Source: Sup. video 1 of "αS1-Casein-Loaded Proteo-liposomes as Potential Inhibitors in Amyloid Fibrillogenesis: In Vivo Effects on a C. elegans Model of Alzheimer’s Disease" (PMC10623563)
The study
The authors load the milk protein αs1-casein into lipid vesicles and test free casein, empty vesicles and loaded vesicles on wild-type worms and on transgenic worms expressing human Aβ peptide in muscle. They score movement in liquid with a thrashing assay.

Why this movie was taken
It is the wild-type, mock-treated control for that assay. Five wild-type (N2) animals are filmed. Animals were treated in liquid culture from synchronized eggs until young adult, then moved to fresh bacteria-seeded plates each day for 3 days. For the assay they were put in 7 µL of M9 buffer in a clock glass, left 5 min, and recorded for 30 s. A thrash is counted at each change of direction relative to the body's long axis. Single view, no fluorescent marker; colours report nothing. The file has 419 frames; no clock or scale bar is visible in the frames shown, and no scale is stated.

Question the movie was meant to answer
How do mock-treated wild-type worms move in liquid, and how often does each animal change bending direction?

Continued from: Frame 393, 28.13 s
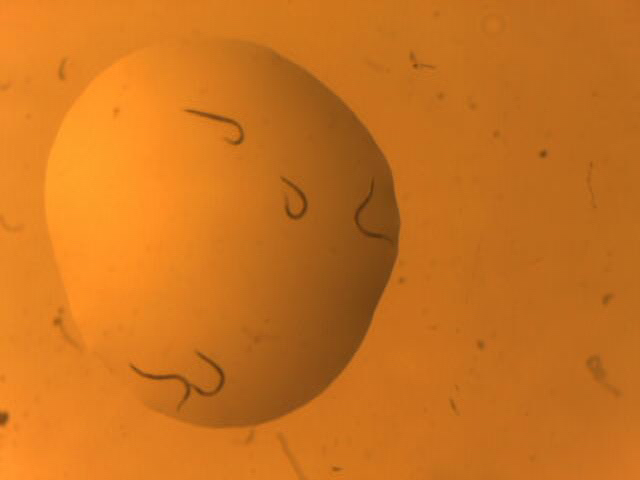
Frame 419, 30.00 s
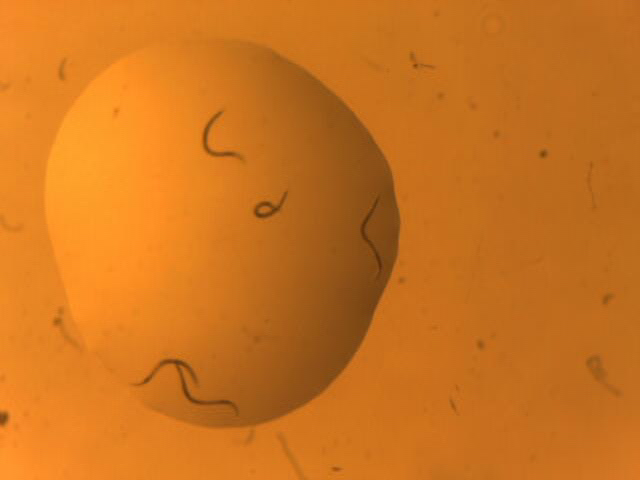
All five worms are still thrashing at 30 s, so this healthy neuromuscular baseline lasts the whole assay. The central worm hooks its leading end at 28.78 s, closes a loop by 28.9–29.07 s and extends by 29.35 s, facing about a quarter turn toward the loop side. It then hooks and loops again by 30.00 s, further evidence that deep bends steer.

The central and margin worms each make one cycle in about 0.85–0.94 s, so they change direction only 2.1 to 2.3 times per second. In the central worm the deep, prolonged bends account for the lower rate. The margin worm does not coil, yet it has slowed from about 0.75 s per cycle, so it may be tiring or pressed harder against the surface; uneven frame timing could contribute, and a couple of cycles cannot decide.

The upper worm's strong bend falls on its other side by 30.00 s, so its bias was probably temporary. The lower pair stays crossed while both reshape continually. Contact does not stop their rhythm, though it makes individual thrashes harder to score.

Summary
All five wild-type worms swam from 0 to 30 s by bending to alternate sides. In other work, cholinergic motor neurons contract muscle on one side, GABAergic neurons relax the opposite side and are needed for fast swimming (PMC7986531), and stretch feedback helps pass the bend along the body. The movie shows only the resulting shapes, but sustained alternation implies that this chain works. In every worm the bend started at the more strongly curving end and ran toward the straighter one, as expected of forward swimming; the lower worm showed it best from 18.52 to 18.80 s. All of them closed coils at times and reopened. The worm near the shaded margin coiled three times to one side from 6.60 to 8.11 s, swam with shallower bends by 11.12 s, then looped near 17.5 s and coiled toward the opposite side by 18.23 s. Coils usually delayed the next reversal. The left-margin worm advanced from 20 to 22.75 s, while a worm at the drop's edge beat with almost no travel. Worms that touched or crossed kept thrashing.

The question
Mock-treated wild-type worms thrash continuously, mixing C-shaped bends, S shapes and brief coils. Swimming without a coil, a worm usually takes about 0.66 s per cycle, or 3 direction changes per second; a cycle with a closed coil takes about 0.97 s, or 2 per second. Over 30 s that gives roughly 80 to 97 changes per worm, about 86 on average, with gaps during coils and crossings filled at each worm's own pace. The video's own caption reports 87.6 thrashes per animal, in close agreement, against 56.4 for mock-treated Aβ worms and 72.8 for Aβ worms given the loaded vesicles in the companion videos. Individual counts are less certain, because worms that cross can be confused and four or more worms seem to speed up together from about 5.8 to 8.4 s, probably through skipped frames. Whether the treatment works needs the replicate data.

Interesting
1. Deep coils come in bouts and change heading: the central worm turned about a quarter at 28.78–29.35 s, and the upper worm reversed its heading at each loop from 21.82 to 24.90 s. They may be steering turns in which one side's muscle drive lasts longer. The shaded-margin worm coiled to both sides, so a fixed imbalance is unlikely. I am confident of the link to turning, but not of its cause. Calcium imaging of head and ventral-cord motor neurons would test it.

2. Coils lower thrash counts without weakness. Cycles with a coil are about half as long again, and one worm stayed looped from about 13.0 to 13.7 s while its partner's leading bend switched sides. I am confident of this. Scoring coiling time and bend amplitude beside thrashes would separate turning from weak muscle, including in Aβ worms.

3. Touching worms keep beating, and two that met near 23.1 s came with different periods, 0.62 and 0.73 s. Each circuit probably sets its own rhythm, though weak coupling during contact remains possible. I am confident that contact did not stop them, less so about independence. Comparing phase in single and paired worms, including touch-defective mutants, would test it.

